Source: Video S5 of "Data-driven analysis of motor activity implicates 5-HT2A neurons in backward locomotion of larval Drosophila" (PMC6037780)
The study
The authors image activity in the isolated nervous system of Drosophila larvae to find neurons linked to crawling patterns, then activate or silence those neurons in freely moving larvae and film behaviour.

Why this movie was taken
It belongs to a silencing test. Temperature-sensitive Shibire blocks synaptic output when warm; larvae were on an agar plate held at 32 °C. Blue light (488 nm, 0.5 mW/mm²), an aversive stimulus, was shone on free-moving larvae, and their peristaltic waves were scored. Two genotypes appear in turn, named at lower left: 'UAS-Shibire' is the control, carrying the effector without a GAL4 driver; '5-HT2A>Shibire' expresses Shibire in cells targeted by 5-HT2A-GAL4, a line made to follow expression of a serotonin receptor. Greyscale views through a stereoscopic microscope; no fluorescent marker is described for this assay. Playback is 2x speed; no clock is visible in the first and last frames. Scale bar 1 mm (seen in the first frame). The exact light-on times are not given for this movie.

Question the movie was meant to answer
Does silencing the 5-HT2A-GAL4 cells change how larvae move when exposed to blue light, compared with the control?

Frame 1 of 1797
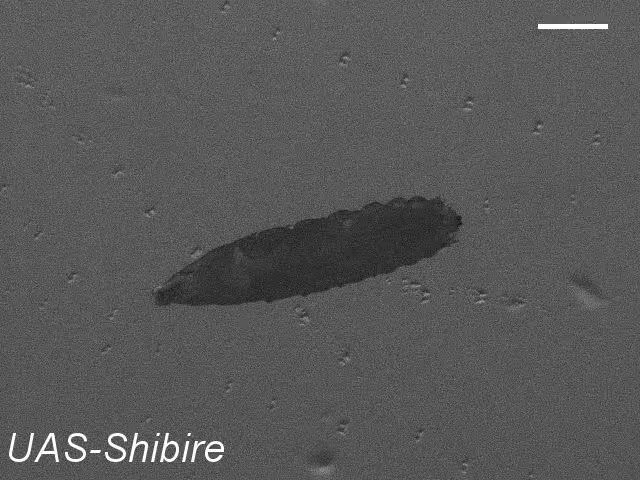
The system is a Drosophila larva, about 4.5 mm long, crawling by waves of muscle contraction that its ventral nerve cord produces segment by segment. In other work, forward crawling comes from waves running tail to head and backward crawling from waves running head to tail, while asymmetric contraction of anterior segments bends the head and steers. Sensory neurons, including light-sensitive cells in the head and body wall, can bias this choice when blue light is aversive. The experiment asks whether output from the 5-HT2A-GAL4 cells is needed for that choice. At 32 °C, temperature-sensitive Shibire, a dynamin, stops synaptic vesicle recycling, so expressing neurons fall silent. This first animal carries UAS-Shibire without a driver, so its circuits should work normally and give the baseline response at this temperature.

The larva now lies nearly straight, its tapered, dark-tipped end probably the head with its mouthparts and its blunt end the tail. Scalloped segment folds are crowded toward the tail, which could mean those segments are shortened at the start of a forward wave, but one frame cannot show wave direction. Regularly spaced paired dents in the agar, roughly 0.9 mm apart, are probably stride marks from earlier crawling. Nothing here shows whether the light is on.

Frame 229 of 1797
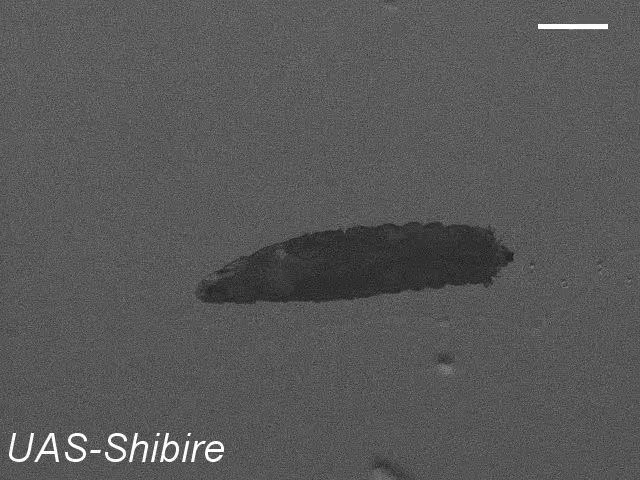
The control larva runs forward steadily, driven by repeated tail-to-head motor waves. Measured against marks in the agar, it advances about 3 mm per 38 frames with its tapered end leading, although tracking holds it near the centre of view. This confirms that end as the head. Paired marks about 1 mm apart appear at the mouthparts and are later uncovered directly behind the tail, so they are probably mouth-hook marks, one pair per wave, left as the hooks anchor the head while the body is drawn up. That pace implies roughly three waves per 38 frames, but the waves themselves pass too quickly to follow here; the folds vary in position along the body, as expected from different wave phases.

Steering stays mild. The body straightens, then the head deflects slightly to one side and the trunk realigns behind it. There is no reversal or large head sweep, so either blue light is off or it has not interrupted this run. Crawling circuits and muscles clearly work in this control at 32 °C.

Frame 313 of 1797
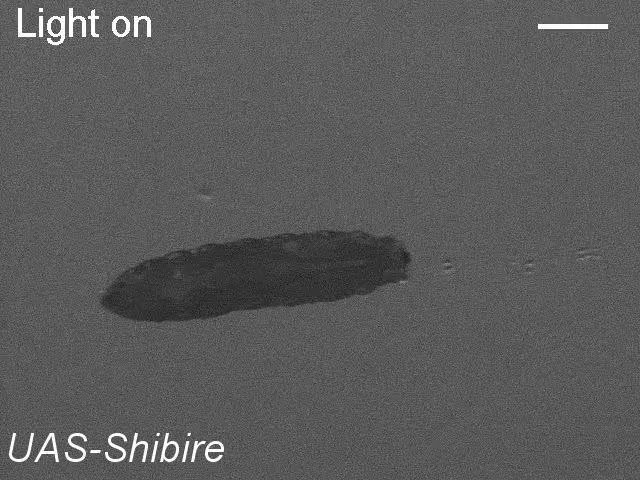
The control larva is still running forward as blue light comes on: the "Light on" label appears between frames 310 and 313, so the response has barely had time to develop. Registered against the agar, the larva advances about 1 mm every 14 frames, including that last interval, so tail-to-head waves are continuing with no reversal yet. The head now looks short and blunt, but it was similarly blunt at frame 285, before the light. That is probably the normal pull-in of the anterior segments within each stride, so it cannot be read as a light response.

Paired streaks appear just ahead of the mouthparts at frame 271, and the dents now behind the tail match where the head touched the agar around frames 229 and 243. This supports reading them as mouth-hook marks, left as the hooks anchor the head during each wave.

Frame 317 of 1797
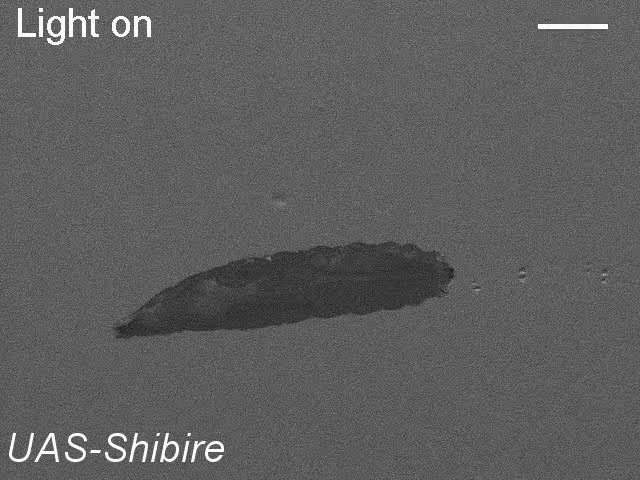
The control larva thrusts its head forward, still moving in the forward direction under blue light. Registered against the agar, the blunt front end of frame 313 extends into a narrow, dark-tipped point, carrying the head about 0.9 mm ahead while the tail advances only about 0.45 mm, so the body lengthens. Probably the anterior segments relax and are pushed out by fluid pressure as the segments behind them shorten, ready for the mouth hooks to grip again. This supports reading the blunt head as a normal retracted stride phase rather than a light-evoked recoil.

The extension is essentially complete by frame 315 and then holds, which could be an anchoring pause or too few independent video samples. A newly exposed mark just behind the tail also fits continued forward travel.

The head angles slightly to one side, about 15° off the trunk. That could be the start of an avoidance turn, but it resembles the mild steering seen before the light; there is no reversal yet.

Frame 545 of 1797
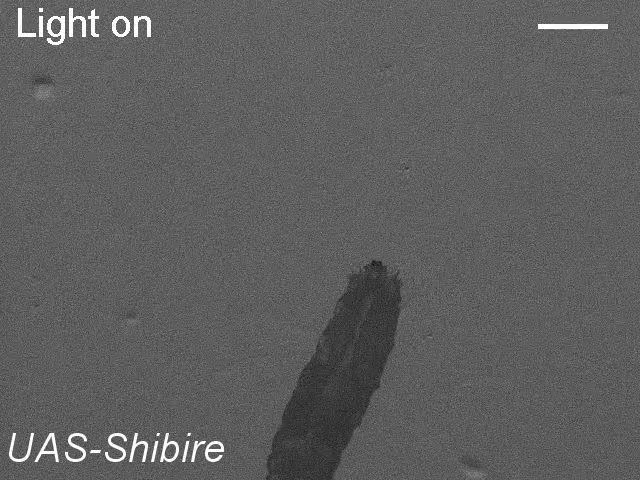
The control larva breaks off its run under blue light, casts its head, backs up in two distinct steps, and leaves along a new path. The head moves first: by frame 331 it has bent to one side, about 20 frames after light onset, while the tail stays in place. Between frames 349 and 358 the tail then goes back about 0.8 mm and the head is pulled in to a blunt front. The head next sweeps to the opposite side (from 361), and a second step at 382–388 takes the tail back a similar distance as the front is pulled in again. The whole body has then retreated about 1.6 mm, re-covering old mouth-hook marks and exposing the most forward ones. Each step is probably a head-to-tail wave, although its passage through the trunk is not clearly resolved.

The second step runs into a tight U (391–409), with anterior muscles on the inner side probably contracting more strongly. Forward travel resumes by about frame 418, at first more than 90° from the old course, easing to roughly 60° by 545, still lit.

In other work, body-wall nociceptors and the larval eye drive backward escape from blue light (PMC7605633). This animal shows that backing, casting and restarting all remain available at 32 °C, giving the baseline for the silenced genotype.

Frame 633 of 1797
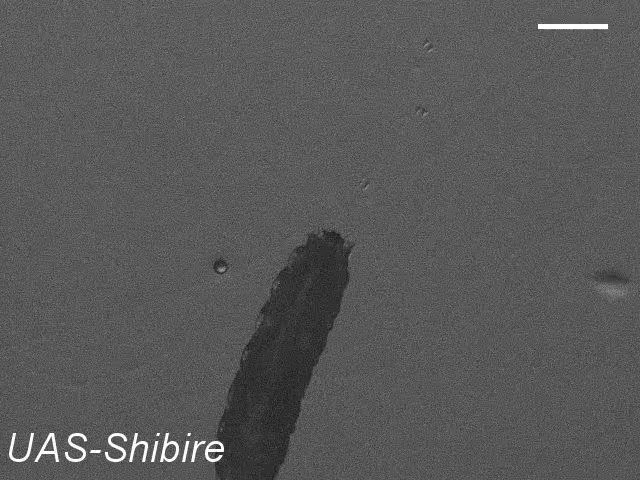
The control larva keeps running forward on its escape course, and the blue light going off does not visibly interrupt it. The label disappears between frames 604 and 618, yet the larva continues in nearly the same direction, with only slight head bending where the head is in view. The fringed end still in view is the trailing tail; the head has moved out of view ahead.

Registered against the agar, the tail advances about 8.5 mm in 88 frames, roughly 20% faster than before the light. That may reflect arousal by the stimulus, though one animal cannot establish it. Paired mouth-hook marks emerge behind the tail 0.9–1.3 mm apart, implying about seven to nine tail-to-head waves. The body shortens to about 4.1 mm with a blunt head at frame 589, then re-extends to about 4.7 mm, as expected of the stride cycle.

Running on without a reversal suggests that, once forward waves restart, the motor circuit sustains them without continued light.

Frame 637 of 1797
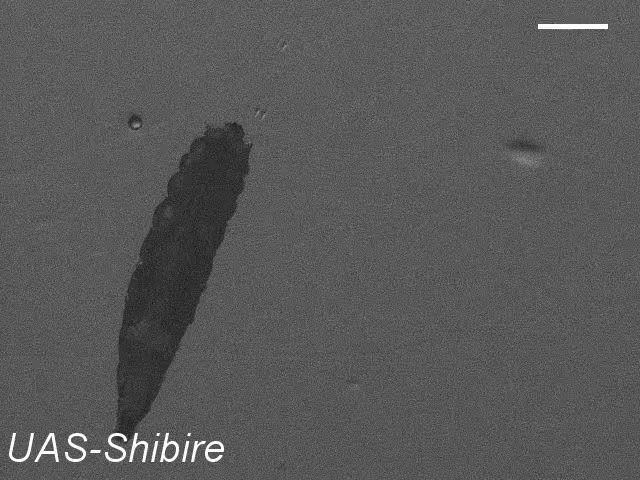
The control larva is still running forward with the light off, and its tail segments now appear to be in the shortening phase of a tail-to-head wave. Measured against the agar, the tail advances about 0.5 mm in four frames, while the folds behind mid-body change from a fairly smooth outline to rounded, bunched lobes. The front half stays smooth and tapers to an extended head, now back in view because tracking has recentred the animal. Motor neurons in the posterior segments are therefore probably active while the anterior segments remain relaxed and stretched. Two close frames support this direction but do not follow a whole wave.

The advancing tail uncovers a mouth-hook pair that lay beneath it, about 1 mm from the previous pair, so stride length remains close to its value before the light. The body keeps its course with no backing or head sweep, supporting a self-sustained run, though this interval is too short to test for a lasting light effect.

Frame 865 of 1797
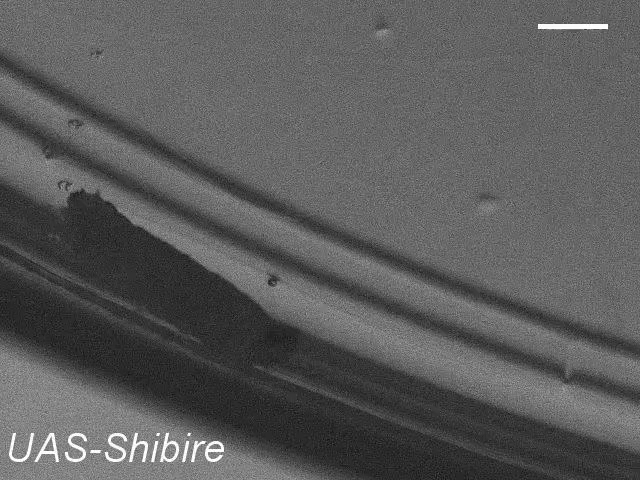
The control larva sustains its run in darkness until it reaches what is probably the dish rim, then slows, turns and follows it. On open agar its tail advances about 3 mm per 38 frames, close to the pre-light pace, so the faster running noted earlier had faded or was a stride-phase sampling effect.

As the head enters the rim zone, mouth-hook marks fall only about 0.5 mm apart and slightly zigzag, so strides shorten. The head makes a first sideways reach along the rim (frame 802) but draws back, while the tail still steps up, leaving the body straight and compact, about 3.4 mm, by 826. The second attempt commits: the head doubles sharply to the same side at 835, stretches along the rim by 838, and the tail follows it round. By frame 865 the body has turned roughly 55° and lies almost along the rim, its head still angled slightly outward.

Touch, slope or moisture cues probably bias anterior muscles to bend toward one side; in other work, mechanosensory neurons trigger such turns. No backing is evident. This turn is best attributed to the boundary, not blue light.

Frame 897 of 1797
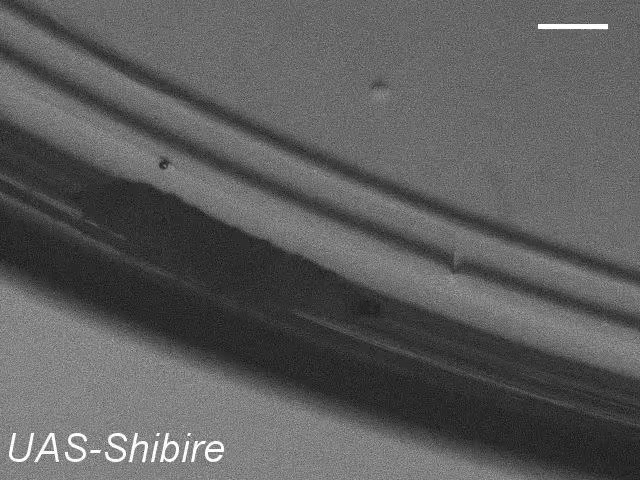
The control larva, still in darkness, completes its turn onto the rim and resumes forward travel. Measured against a nearby agar mark, the tail keeps advancing while the head probes outward and gains little distance along the rim up to frame 883. At frame 886 the trunk arches away from the rim and the head bends sharply toward it, probably because posterior segments push forward while the head is blocked or anchored.

The head then comes free and sweeps right across: at frame 889 it is lifted or swung well past the rim line to the agar side. By frame 892 it has been laid back along the rim and the body is straight, with the head about 1.4 mm farther on and the body lengthened from about 3.7 to 4.8 mm. Such a full-width sweep suggests an active head cast, with the inner side of the bend switching from rim to agar, although release of the arched trunk may contribute. The tail then catches up by about 0.9 mm. The larva thus negotiates an obstacle by bending and casting without backing, unlike its response under blue light.

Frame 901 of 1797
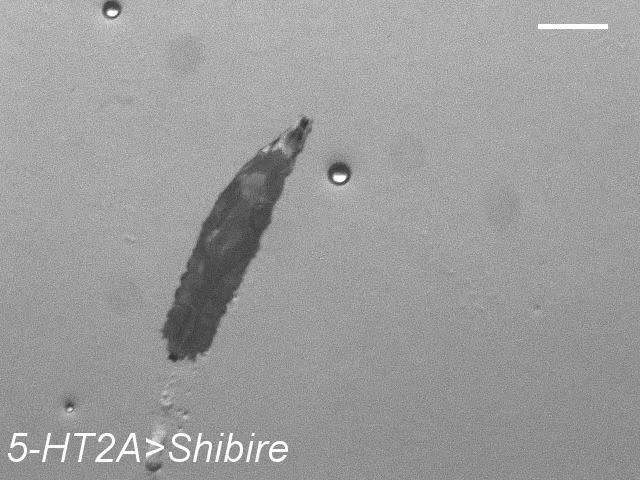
The system under test is now a different larva, in which cells targeted by 5-HT2A-GAL4 carry Shibire and should be losing synaptic output at 32 °C. This tests what those neurons transmit, not the serotonin receptor itself, since silencing removes all their vesicle-dependent output. The switch to this animal is a cut, so its posture is not a continuation of the control's rim run.

The larva lies extended, about 3.9 mm long, with its tapered head and dark mouthparts protruded and its blunt, fringed tail behind. Anterior segments look smooth and stretched while posterior ones are scalloped, a posture the control also adopted during forward strides. Muscle tone and body shape are therefore not grossly abnormal, but one posture cannot show whether waves are running or in which direction.

Disturbed agar lies in line behind the tail, probably left by earlier forward crawling, though these marks are more clustered than the control's roughly 1 mm stride marks. No "Light on" label is present, so this should be the pre-stimulus baseline.

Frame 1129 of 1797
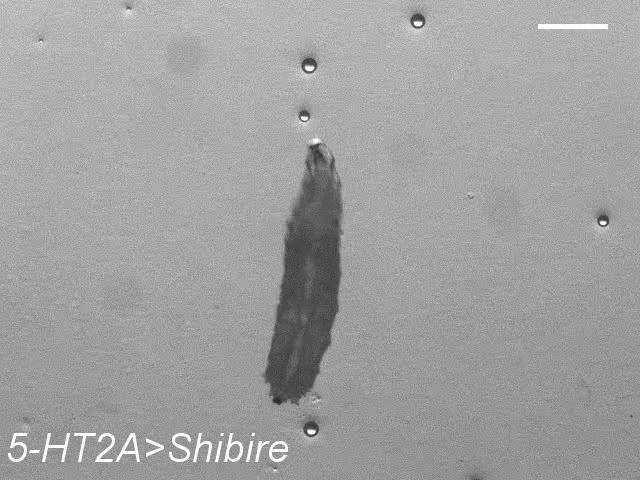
Forward crawling persists in the 5-HT2A>Shibire larva at 32 °C, so its motor circuit can still generate repeated propulsive waves without light. Measured against droplets on the agar, the tail advances in every sampled interval, about 12 mm over 228 frames, with no net retreat. The head alternates between a thin, protruded form and a blunt, retracted one at frame 1091, as in the control's stride cycle, though individual waves are not resolved.

The pace averages about 2 mm per 38 frames, against roughly 3 mm in the control. This larva is shorter (about 3.9 mm), which explains part of the difference; smaller or less frequent strides, or the silencing itself, could account for the rest, and one animal cannot decide. Steering also works: the head deflects slightly at frame 1053 and the course curves gently, without a large sweep.

No "Light on" label appears in the sampled frames, so this is the baseline. If 5-HT2A-GAL4 cell output is blocked as intended, it is not essential for forward runs; its role in backing is still untested.

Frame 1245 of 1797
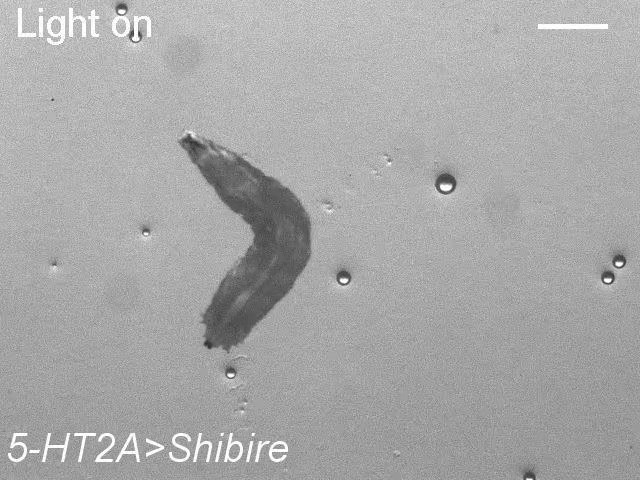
Blue light is now on, and the 5-HT2A>Shibire larva halts its run and sweeps its head to the other side. This shows that light sensing still reaches the steering circuit when these cells should be silenced.

The sweep must be separated from an earlier bend: before the light, by frame 1187, the head had already turned gently one way with the trunk following, so that was spontaneous steering. The label appears between frames 1210 and 1213, and the tail still steps forward about half a millimetre up to 1222. It then slides back about 0.4 mm by 1228 as the head starts to swing, so the larva probably abandons a stride already under way. By frame 1245 the front half has swung about 100° to the opposite side, bending the body at its middle, while the rear half stays in place. Muscles on the inner side of the bend are probably contracting more strongly. Mouth-hook marks from the abandoned course lie exposed where the head had been.

This single tail slip is about half of one of the control's two backward steps, and the head is swinging rather than pulled straight back, so a full backward wave is not shown. It is too early to say backing is lost.

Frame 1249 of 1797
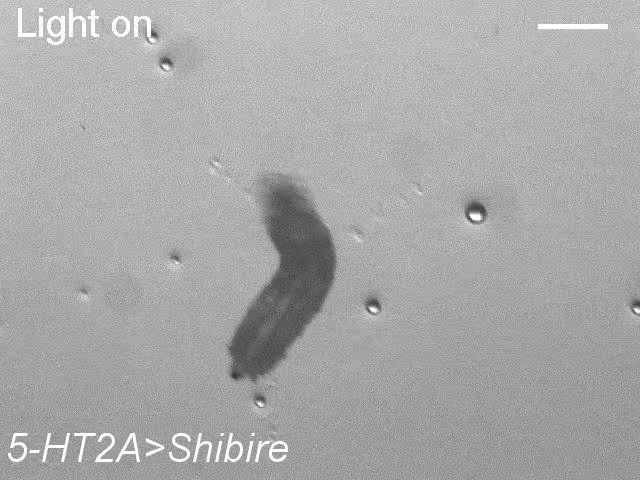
The 5-HT2A>Shibire larva, still under blue light, abruptly pulls its head in and partly unwinds the sweep, so the turn seen a moment ago has not become a new course. Measured against the agar droplets, the head withdraws about 0.9 mm, leaving a fresh mouth-hook mark exactly where it had touched the agar, with a thin streak running from it toward the body. The hooks were probably anchored and then dragged back. The anterior half shortens and thickens, the body bend eases by roughly 35–40°, and the blurred head tip is probably still swinging or lifted.

The tail barely moves, so the body shortens from the front, unlike a forward stride in which the tail is carried up first. Strong contraction of anterior segments is probably responsible. It could be the start of a head-to-tail backward wave or only a withdrawal between head sweeps. Without tail retreat, backing is not shown, but the silenced animal clearly can recoil its head.

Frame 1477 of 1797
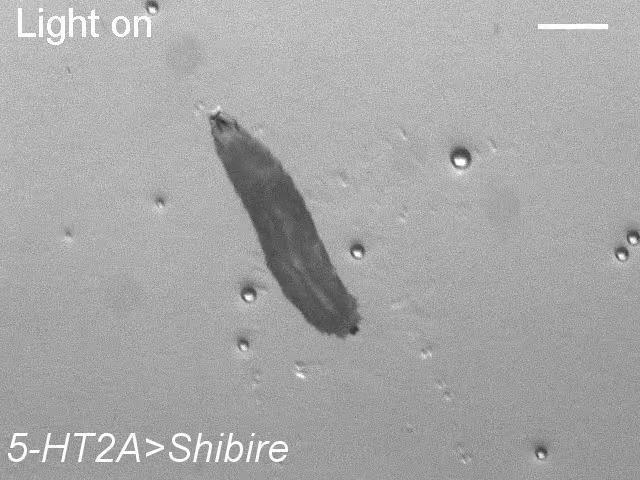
Under blue light, the 5-HT2A>Shibire larva answers by turning over and over, with no measurable backing in this stretch. The head withdrawal runs straight into a swing to the opposite side, reached by frame 1255. The head goes back again by 1318 and over once more by 1333, and this time the trunk follows it round until the body is nearly straight. A brief flick outward at 1381 is then reversed within a few frames into a strong bend to the other side. By 1402–1408 the head has folded round to meet the tail. The curl opens, and by 1477 the body is straight, with the head about 0.3 mm from the mouth-hook mark left near frame 1245.

Inner-side muscles probably contract more strongly in each bend, and the side switches between sweeps. Forward waves probably continue too: the tail gains about 1 mm per 38 frames from 1287 to 1363 and follows the front round, yet its net displacement is only about 1.9 mm, against 12 mm in the dark baseline.

The earlier recoil now looks like withdrawal between sweeps. If these cells are silenced, their output seems dispensable for light-evoked turning; missing backing suggests a role there, but small or brief backward steps could be missed and this is one animal.

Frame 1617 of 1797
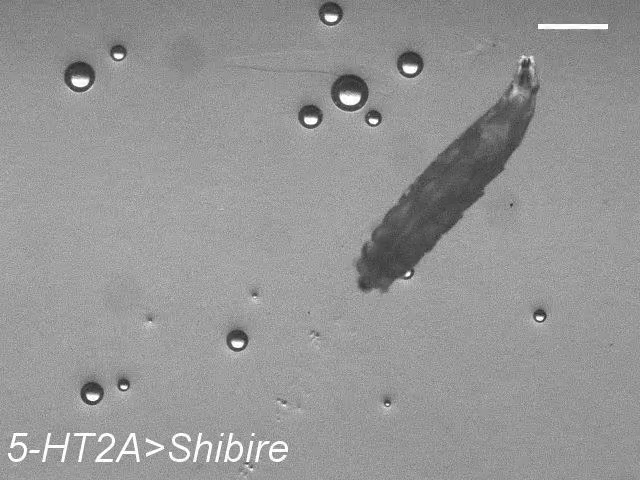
The 5-HT2A>Shibire larva leaves its turning bout and resumes sustained forward crawling before the blue light ends. By frame 1500, still lit, its tail has advanced about 1.5 mm. The label disappears by frame 1524, yet forward travel continues. Light offset therefore did not trigger this restart, and as in the control, the run outlasts the stimulus.

The tail gains ground in every sampled interval, about 10.5 mm in 140 frames, with no net backing. Its pace rises to roughly 3 mm per 38 frames in darkness, against 2 mm before the light and about 3 mm in the control. Mouth-hook marks behind it lie about 1 mm apart, so tail-to-head waves probably run at control-like stride length and rate. The slow baseline is thus unlikely to be a fixed motor deficit; arousal after light could explain the gain.

Steering continues: the course curves about 70° to one side, then the head deflects mildly the other way. Turning and running look intact; only backing remains unseen.

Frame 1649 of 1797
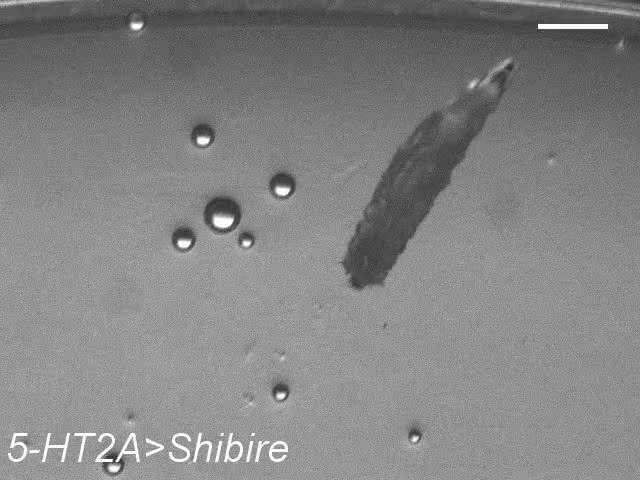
The 5-HT2A>Shibire larva keeps its forward run going in darkness, and one stride cycle is now partly visible. Registered against the agar droplets, the tail advances about 2.4 mm in 32 frames, gaining ground in every sampled interval. The faster pace seen after the light therefore persists, at close to 3 mm per 38 frames.

The head first gains little while the tail creeps up. By frame 1628 the front is blunt and pulled in, and by 1633 it has shot out about 1 mm into a narrow tip. Anterior segments probably shorten as a tail-to-head wave arrives, then relax and are pushed forward by fluid pressure so the mouth hooks can grip again. The control showed the same cycle, so this wave pattern seems not to need output from these cells, if they are silenced.

The dish rim now comes into view just ahead of the head, but the larva neither slows clearly nor turns yet. Any turn or backing soon after could be a response to contact rather than light.

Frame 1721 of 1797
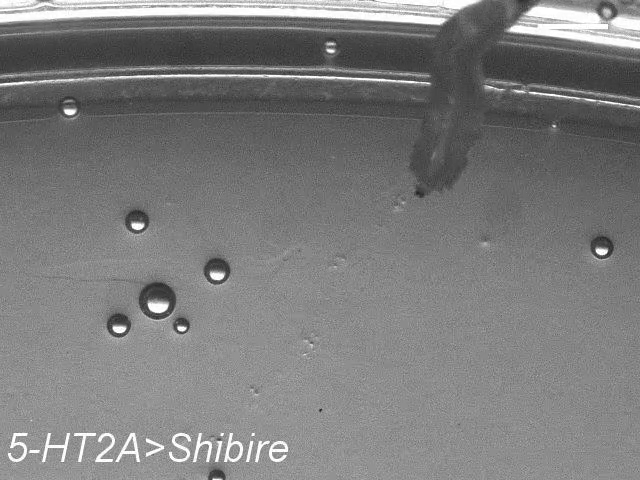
The 5-HT2A>Shibire larva meets the dish rim in darkness and negotiates it by probing and bending, again without backing. The tail advances about 2.4 mm from frames 1649 to 1685, leaving mouth-hook marks 1.0–1.3 mm apart, so normal forward strides carry it right to the edge. The head first bends along the boundary (frame 1673), then swings to the other side and crosses it by 1685. From there the tail nearly stops until 1709, while the head probes and returns to the first side. Tail-to-head waves have probably paused as touch or slope cues bias the anterior muscles. By 1721 the tail has stepped forward about 0.7 mm and the trunk follows the front over the edge, apparently onto the dish wall.

Head casting, pausing and restarting therefore seem not to need output from these cells, if they are silenced. The control also turned here without retreating, so missing backing at the rim does not reveal a deficit; only the blue-light comparison suggests one.

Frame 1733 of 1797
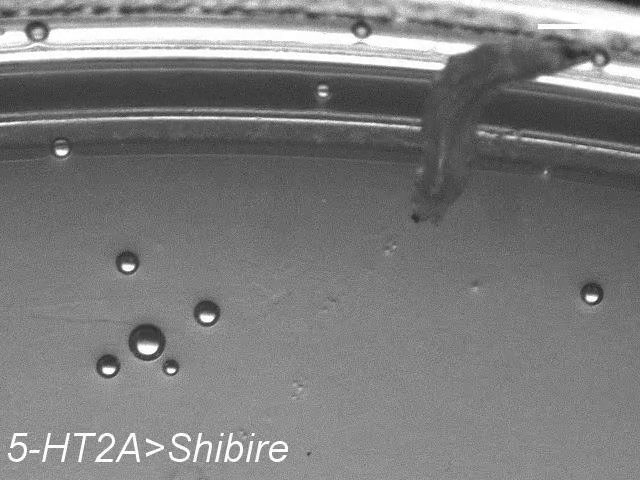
The 5-HT2A>Shibire larva carries a stride through at the boundary in darkness, stretching its front along the dish wall while its rear stays on the agar. The tail had stepped forward by frame 1721, leaving the posterior end broad and bunched. That end then narrows and creeps up only about 0.25 mm. Registered against a droplet on the wall, the head is still held back at frame 1725, then extends about 0.9 mm by 1731 and holds there. This order, tail first and head last, fits a tail-to-head wave reaching the front, after which the anterior segments relax, are pushed out by fluid pressure and probably grip again.

The front half points along the wall, sharply angled to the trunk, so stronger contraction on the inner side probably steers it, though the wall may also deflect it and foreshortens these distances. Propulsion and bending thus combine at an obstacle without output from these cells, if they are silenced. The tail never retreats, but with no blue light this adds nothing on backing.

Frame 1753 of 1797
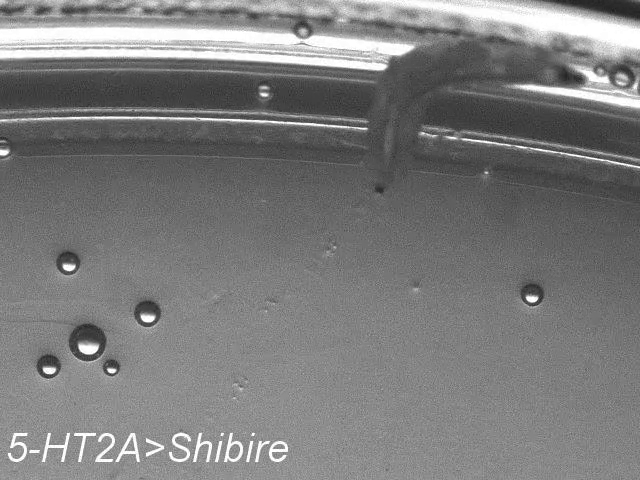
The 5-HT2A>Shibire larva takes another forward stride along the dish wall in darkness, repeating the tail-first, head-last sequence. Measured against agar droplets, the tail moves up about 0.5 mm by frame 1740, its broad, ragged end gathering into a narrow tip, then holds. The head stays beside a wall droplet until about 1743. By 1746 the front is thick and blunt, and by 1753 it has extended roughly 0.7 mm, past the droplet's position.

Posterior muscles probably shortened first, and as the wave reached the front, the anterior segments thickened, then relaxed and were pushed forward by fluid pressure. The body keeps its sharp bend while the head now follows the wall's curve, so local muscle asymmetry, wall guidance or both probably steer it.

The two successive head extensions come within about 22 frames, so wave generation continues, perhaps slightly slower than on open agar. Backing remains untested here without blue light.

